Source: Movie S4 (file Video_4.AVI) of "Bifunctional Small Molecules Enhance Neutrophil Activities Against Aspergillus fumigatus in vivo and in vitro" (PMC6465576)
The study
The authors test two-part small molecules, an antifungal part that binds the fungus joined to a formyl peptide that binds the receptor FPR1 on neutrophils, and ask what they do to interactions between human neutrophils and the mould Aspergillus fumigatus, in microfluidic devices and in zebrafish larvae.

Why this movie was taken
It belongs to the hyphal tip assay. The fungus is grown for about 18 h in a device that confines hyphae in channels, then meets primary human neutrophils. The supplement lists this movie without any compound; a companion movie has compound C-016 added. Red is RFP made by the fungus; blue is Hoechst, a DNA dye marking neutrophils; the grey background appears to be transmitted light. Single panel. The printed clock runs from 0.00 to 14.00 hours over 57 frames, so about 15 min per frame. No scale bar is shown.

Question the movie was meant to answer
How do neutrophils and hyphae confined in a channel behave over time when they meet without added compound, and does hyphal tip growth change?

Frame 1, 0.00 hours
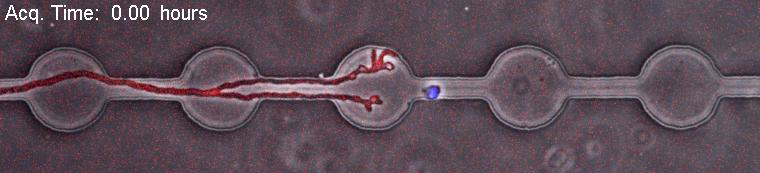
*Aspergillus fumigatus* is a filamentous mould that extends at its hyphal tips, where secretory vesicles deliver new membrane and wall-building enzymes. New tips arise by branching. Human neutrophils find such fungi by chemotaxis, but a hypha is too long to engulf, so in other work they attach to it and attack from outside with oxidants, granule proteins and sometimes extracellular DNA traps, often after recruiting more neutrophils. The channel forces the two to meet nearly head-on, so tip advance, arrest or rebranching can be followed. With no compound listed, this movie should show how well neutrophils restrain tips unaided.

At the start the fungus is well established and RFP fills its hyphae, which suggests intact, protein-making cytoplasm. One hypha forks in the second chamber, and both branches run side by side into the third. There the upper branch carries several short, curling branches against the wall, and the lower ends in a stubby fork. This crowded branching could reflect the chamber's geometry or earlier neutrophil contact; one frame cannot say. A single neutrophil, with compact Hoechst-stained DNA, sits in the channel just ahead, not touching either tip. A small dark projection faces the fungus, possibly a leading edge, but its direction of travel is still unknown.

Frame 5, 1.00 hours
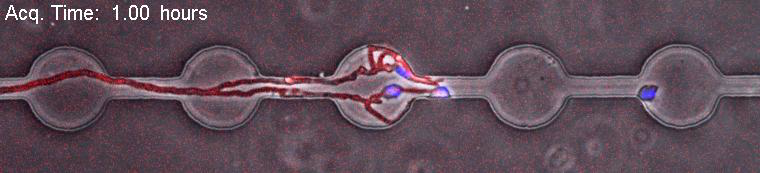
The neutrophils find the fungus quickly, but contact has not stopped growth. By 0.25 h a neutrophil lies on the curled upper branches, probably the one that was waiting in the channel, so its projection was plausibly a leading edge. It stays there, yet by 0.75 h a hypha has slipped past it along the wall, and by 1.00 h it is in the channel. The lower fork also lengthens into two main branches. A second neutrophil attaches to the flank of the inner one by 0.75 h, while its tip keeps advancing; another covers that tip at 1.00 h, hiding whether it has arrested.

More neutrophils enter from the far side, consistent with chemotaxis to fungal products or to signals such as LTB4 from attached cells, though neither is shown. Because the tip's growth machinery is apical, flank attachment may spare it. Contacted hyphae retain RFP, giving no sign of lysis. Small bumps behind, between the second and third chambers, may be new lateral branches.

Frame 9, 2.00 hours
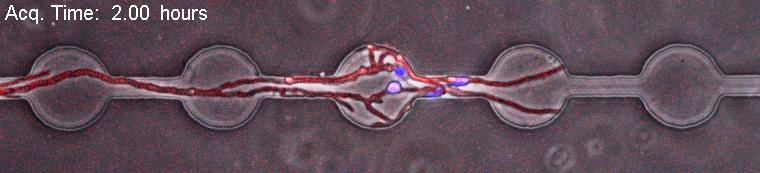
The fungus is outgrowing its attackers, but through apices they have not covered. The tip covered at 1.00 h does not break through: at 1.25 and 1.50 h a dark point, probably that tip, protrudes equally far from beneath the neutrophil. Two other hyphae, both from the upper hypha that had slipped along the wall, extend beyond this cell by 1.25 h. They then cross the next chamber at a steady rate, each gaining about 40% of a chamber diameter every 15 min, and reach its far side by 2.00 h. In other channel work, neutrophils also inhibited the tips they engaged while at least one hypha usually evaded them (PMC5261818). From 1.75 h overlapping hyphae hide the covered tip, so a stall is visible but lasting arrest is not shown.

A new neutrophil travels from the fifth chamber to the fourth by 1.25 h and is attached to the upper hypha by 1.50 h, yet that tip does not slow. This supports the idea that flank contact spares the apex. The attached cells stay put rather than following, perhaps held by adhesion to the wall.

A lateral branch appears near the entrance to the third chamber at 1.75 h and lengthens, and another hypha enters the first chamber. RFP persists under the attached cells. The neutrophil inside the third chamber rounds up by 2.00 h, its Hoechst signal paler; this could be reduced motility or early death, but one frame cannot tell.

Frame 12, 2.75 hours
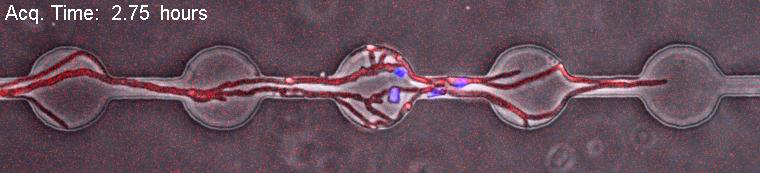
The fungus keeps escaping, now by branching as well as tip growth. The two leading hyphae follow the wall of the fourth chamber into the next channel by 2.25 h and converge. The lower tip then gains about half a chamber diameter every 15 min and is inside the fifth chamber by 2.75 h, with no slowing. The upper tip becomes hard to separate from it. Bending at walls without stopping suggests the apical growth machinery reorients while secretion continues.

A third hypha emerges at 2.25 h from beside the neutrophil attached ahead of the third chamber and grows more slowly into the fourth, at about 20% of a chamber diameter every 15 min. A thin tip also runs along the lower leader into the fourth chamber by 2.50 h and reaches its wall by 2.75 h. It could be a side branch, or the tip that had stalled beneath a neutrophil growing on again; the overlap hides its origin. Side branches extend in the first three chambers too, some far from any neutrophil, so contact is not required for branching.

The same four neutrophils stay behind, and no newcomers arrive. The rounded one changes shape again by 2.75 h, making early death less likely.

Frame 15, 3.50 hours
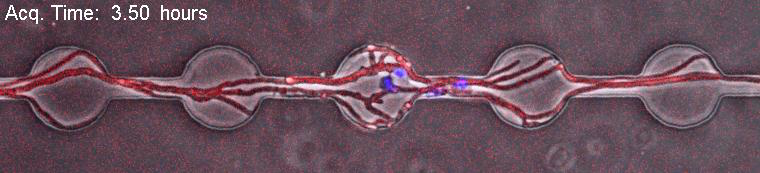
The fungus has now left the attacking neutrophils well behind. The leading tip crosses the fifth chamber, still gaining a little over half a chamber diameter every 15 min, enters the exit channel by 3.25 h and leaves the view by 3.50 h. A second hypha enters the fifth chamber by 3.00 h, reaches its wall and bends along it; this is probably the upper tip that was hard to separate earlier, though a new branch is possible.

The fungus also colonises space behind its front. The slower hypha in the fourth chamber reaches the wall, another emerges beside it by 3.25 h, and a branch crosses the second chamber. Several growing apices suggest that cytoplasm and secretory supply remain ample.

The once-rounded neutrophil changes shape at 3.25 h and moves toward its neighbour, with darker, more compact Hoechst. This shows it is still motile, which argues against early death. The other three stay attached, but the one that covered the lower tip loses about half its Hoechst signal between 2.50 and 3.50 h while the others do not. It could be dying or releasing DNA, or hyphae may be covering it. No new neutrophils arrive.

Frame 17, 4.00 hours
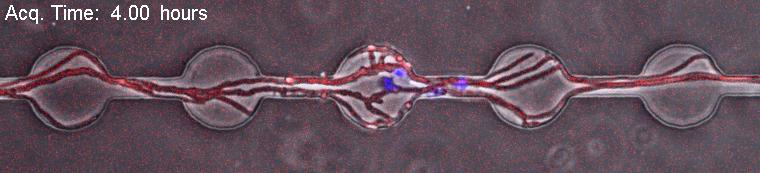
The fungus completes its escape from view, and growth behind it falls away. The second hypha in the fifth chamber follows the wall into the exit channel by 3.75 h and appears to run to the edge of view beside the first by 4.00 h. Its bend at the wall therefore redirected the apex without arresting it, and more than one tip has now outgrown the neutrophils.

Within view, the area newly covered by hyphae in 15 min drops to about a tenth of its value at 3.25 h, only partly because the leaders have gone. The newest branch in the fourth chamber still gains roughly 10% of a chamber diameter every 15 min, while its wall-touching neighbour and the branch in the second chamber barely advance. Growth also ceases in the first chamber, about four chamber diameters from the nearest neutrophil, so direct contact is not needed to explain it. Unequal secretory supply among apices, or a limit shared along the channel, could.

The four neutrophils stay in place with only slight shape changes, and none follows the tips or arrives anew. RFP persists in hyphae beside them, giving no sign of lysis.

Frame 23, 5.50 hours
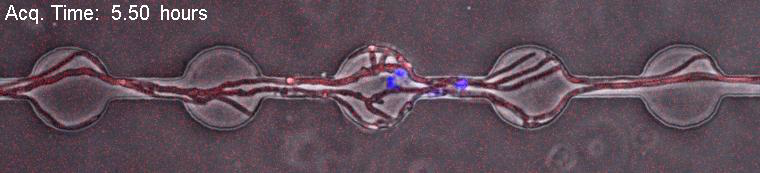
The fungus stops growing within view, and does so early in this interval. The newest branch in the fourth chamber makes no further extension after about 4.00 h, although space lies ahead of it, and from 4.25 h no tip advances and no new branch appears in any chamber. Because tips with no neutrophil on them stop within the same half hour or so, direct attack cannot account for all of it. Nutrient or oxygen depletion, a change in temperature, supply going to the escaped leaders, or diffusible neutrophil products could each contribute. The leaders are out of view, so this does not show that the whole colony has arrested.

RFP dims by roughly 20 to 40% along most hyphae, including those far from neutrophils, while their outlines stay intact. That fits an imaging change, bleaching or reduced protein synthesis better than local killing.

The four neutrophils remain beside the same hyphae, and none pursues the fungus. The one inside the third chamber, still moving at 3.25 h, now makes only small shape changes. Two cell types falling quiet together would fit a shared change in surroundings, but that is a guess, since neutrophils may simply have settled. The cell that covered the lower tip keeps only about half its earlier Hoechst signal.

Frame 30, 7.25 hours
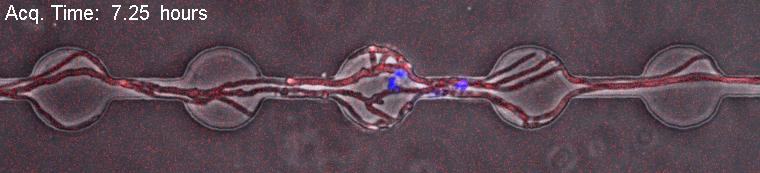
The fungus and its neutrophils have settled into a standoff. No tip in view extends between 5.50 and 7.25 h and no new branch forms, although the leaders took only about two hours to cross the fourth and fifth chambers. The pause still includes a branch with open space ahead in the fourth chamber, so a wall in the way cannot explain every arrest. Shared limits such as nutrients, or dormancy of apices behind the colony's front, are plausible but untested.

The hyphae keep their outlines. RFP reaches its lowest level near 6.25 h and then recovers by 7.25 h to above its 5.50 h level in the hyphae running into and beyond the fifth chamber, while staying low in the first. Recovery argues against simple bleaching, and the difference between hyphae means imaging alone is unlikely to explain it. Resting hyphae that still make or receive RFP are probably alive.

The four neutrophils stay put, and their shapes no longer change measurably. Three keep bright, confined Hoechst patches. The cell that covered the lower tip is much fainter and its signal slightly more spread, so limited DNA release or death of that one cell cannot be excluded. Without a death marker, the others could be adherent and alive, or spent.

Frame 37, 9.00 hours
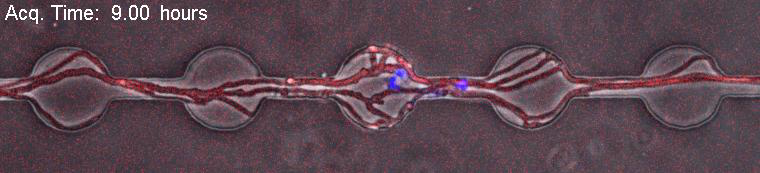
The standoff lasts until about 8.25 h, and then the fungus begins to stir. From 7.25 to 8.25 h no tip in view extends, so the pause behind the front has lasted some four hours and looks like a sustained arrest rather than a brief hesitation. By 8.75 h the newest branch in the fourth chamber has crossed the last short gap to the wall, and by 9.00 h small buds appear on the lower hypha leaving the fourth chamber and on the upper hypha in the third. The apices and hyphae had therefore kept their capacity to grow. The escaped leaders cannot be judged.

The hyphae keep their outlines but differ in RFP. In the fifth chamber the straighter hypha brightens by nearly half, while its curved neighbour, with no neutrophil on it, remains dim. Uniform bleaching would not explain that contrast. Septa may separate compartments with different cytoplasmic content or protein synthesis, though depth in the channel could also contribute.

The neutrophils hold their positions and show no measurable shape change. Three keep compact Hoechst patches, while the one that covered the lower tip fades further. They neither pursue the fungus nor visibly break it down, and no newcomers reinforce them.

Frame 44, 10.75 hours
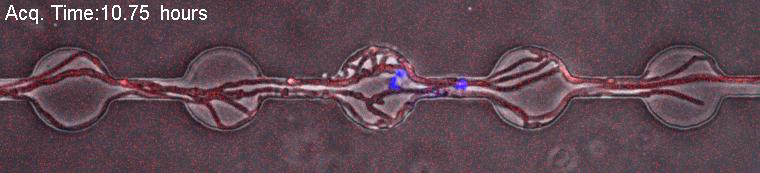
The fungus breaks the standoff by making new tips. The bud on the lower hypha where it leaves the fourth chamber is a clear lateral branch by 9.25 h, follows the channel wall and is well inside the fifth chamber by 10.75 h. It gains roughly 15 to 30% of a chamber diameter every 15 min, slower than the original leaders. Its RFP is faint, probably because the young compartment is still filling with reporter.

Another branch appears in the second chamber by 9.50 h and crosses to its wall by 10.25 h. Short branches multiply on the upper hypha of the third chamber, on the side facing away from the neutrophils and about half a chamber from them. A small RFP-bright swelling also appears at 10.25 h in the channel before the fifth chamber, possibly a bud.

Complete nutrient exhaustion now seems unlikely. Renewed branching may reflect redistribution of secretory supply, and a pause can itself favour it: in other work, hyphae stalled by cold branched about three times more once growth resumed (PMC5261818). The neutrophils remain in place, neither following the new tips nor preventing branching in the same chamber.

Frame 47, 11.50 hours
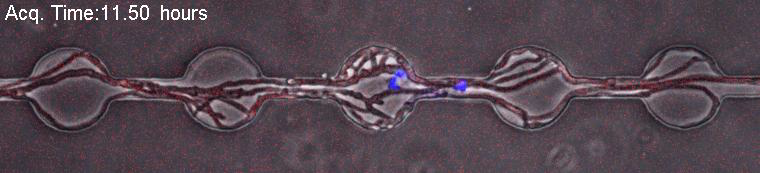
The fungus extends its branching wave, and regrowth is no longer confined to a few tips. In the fifth chamber, the lateral branch reaches the wall by 11.00 h and bends along it away from the exit by 11.25 h. A second branch appears above by 11.00 h, gaining roughly a third of a chamber diameter within 15 min, somewhat below the original leaders' pace, then turns along the wall. Such turns fit the apex following the wall according to its angle of approach.

In the second chamber, one branch follows the wall into the next channel, and new short branches form by 11.50 h. In the third, a further hypha crosses the lower half of the chamber, about half a chamber from the attached neutrophils. Regrowth across several chambers together suggests colony-wide resupply or release from a shared inhibitor, both untested.

The neutrophils stay in place and do not stop these tips. RFP drops at 11.50 h together with the background, so this is probably imaging, not fungal injury.

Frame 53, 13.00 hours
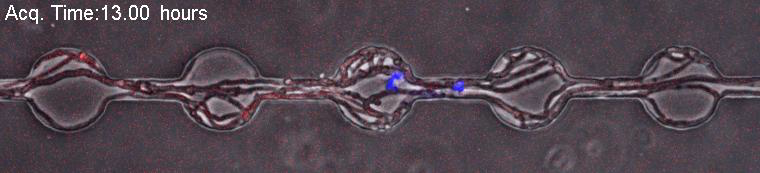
The fungus sends a fresh tip out past the neutrophils and fills the space it already holds. Where the lateral branch meets the far wall of the fifth chamber it has forked: by 11.75 h a new tip enters the exit channel, and it reaches the edge of view by about 12.00 h, close to the original leaders' pace. The other arm follows the wall back around the chamber and nearly closes a loop by 12.50 h. Regrowth therefore includes fast escape as well as local filling.

Short branches form beside the upper branch of the fifth chamber. In the fourth, a branch grows back from the exit from 12.25 h and meets the lower hypha by 13.00 h, while others line the upper wall. Branches in the second thicken into a small network. Many apices now seem to share the supply.

RFP-bright spots appear on hyphae at the wall in the first chamber by 11.75 h and the second by 12.00 h, and persist. They probably mark local concentrations of cytoplasm, though a hypha turning through the focal plane could look similar. RFP elsewhere stays low while hyphae keep growing, so its dimness does not indicate killing.

The neutrophils hold position without measurable shape change. Three keep compact Hoechst patches and the one that covered the lower tip stays faint, so the group looks increasingly spent; viability remains untested.

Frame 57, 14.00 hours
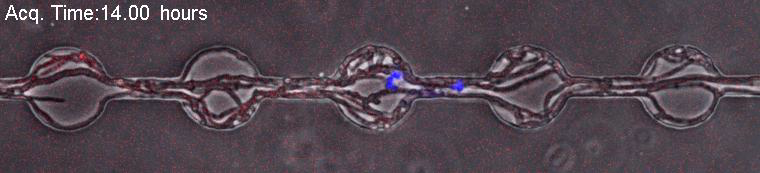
The fungus is still making progress at the end, with a new tip entering from older territory. A hypha reaches the first chamber from the channel behind by about 13.25 h and grows straight into open space, gaining roughly 15% of a chamber diameter every 15 min. That is well below the original leaders' pace, perhaps because many apices now share secretory supply.

In the second chamber, short branches pack the lower wall while the older hyphae bow aside by about a tenth of a chamber diameter. New growth confined beneath them is probably pushing them, as turgor-driven tips can. Short branches also crowd the upper walls of the first and fifth chambers.

The RFP-bright spot in the second chamber fades by 14.00 h while the first-chamber spot remains, so at least one was transient, consistent with shifting cytoplasm or focus. The hyphae there stay intact.

The neutrophils stay put; three keep compact DNA signal and the one that covered the lower tip remains faint. Without added compound, this small group attached and may have stalled one tip, but neither cleared the fungus nor contained its growth. One channel without a neutrophil-free control cannot show whether they slowed it or caused the long pause.

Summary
*Aspergillus fumigatus* grows at hyphal apices and makes new ones by branching, while neutrophils, unable to engulf a whole hypha, attach and attack from outside. Here neutrophils attached to hyphae by 0.25 to 1.00 h. One covered the tip of the lower hypha, which then stalled from 1.25 to 1.50 h before overlap hid it. Two tips from the upper hypha, with neutrophils only on its flanks, ran past. These leaders crossed the fourth chamber by about 2 h, and the first left view by 3.50 h at roughly half a chamber diameter per 15 min; a second appears to have reached the edge by 4.00 h. The four neutrophils stayed near the third chamber and did not pursue.

Growth in view fell about tenfold between 3.25 and 4.00 h and was absent from about 4.25 to 8.25 h, including at tips with no neutrophil on them. It restarted by 8.75 to 9.00 h. Lateral branches spread through several chambers by 11.50 h, a new tip left by the exit channel at about 12.00 h, and another hypha entered the first chamber at about 13.25 h. Hyphal outlines stayed intact while RFP fell, partly recovered and fell again, so falling RFP alone does not show killing.

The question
The movie answers this partly. Neutrophils find and attach to the hyphae, then remain almost in place. A covered apex probably stalls, while uncovered apices of flank-contacted hyphae keep growing (1.00 to 4.00 h). This resembles other channel work, where engaged tips were inhibited but at least one hypha usually evaded the neutrophils (PMC5261818). Tip growth in view does change: fast advance, arrest from about 4.25 to 8.25 h, then renewed branching and escape (9.00 to 14.00 h). Attachment gave no durable containment in this channel. Whether neutrophils caused the pause is not answered, because there is no neutrophil-free control, distant tips also paused, and the leaders left view. In the companion movie with C-016, tens of neutrophils crowd the fungal front by 4 h and the hyphae do not reach the last chamber in 18 h. One channel each, starting with different hyphae, cannot isolate the compound's effect; replicates are needed.

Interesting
First, apices in separate chambers stopped within about an hour and restarted within about an hour some four hours later. The last moving neutrophil also fell still near the time of the stop. This could reflect a shared change in temperature, oxygen or nutrients, redistributed secretory supply or a diffusible neutrophil product. I am confident of the pattern but not the cause. Neutrophil-free channels on the same stage, with temperature and medium flow recorded, would separate these. The pause may itself have favoured the later branching, as cold-stalled hyphae branch more on resuming (PMC5261818).

Second, the neutrophil that covered the lower tip lost about half its Hoechst signal by 3.50 h and became fainter and more spread later, unlike its neighbours. It could be nuclear decondensation, death, limited DNA release, defocus or overlying hyphae; the fading is clear, the cause is not. An impermeant DNA dye, citrullinated histone staining and z-stacks would test it.

Third, hyphae meeting walls usually bend and follow them, so the apex probably reorients without losing secretion. The bending is clear, but the mechanism is a guess. Imaging a labelled Spitzenkörper (the vesicle cluster at the tip) while varying wall angle would test it.

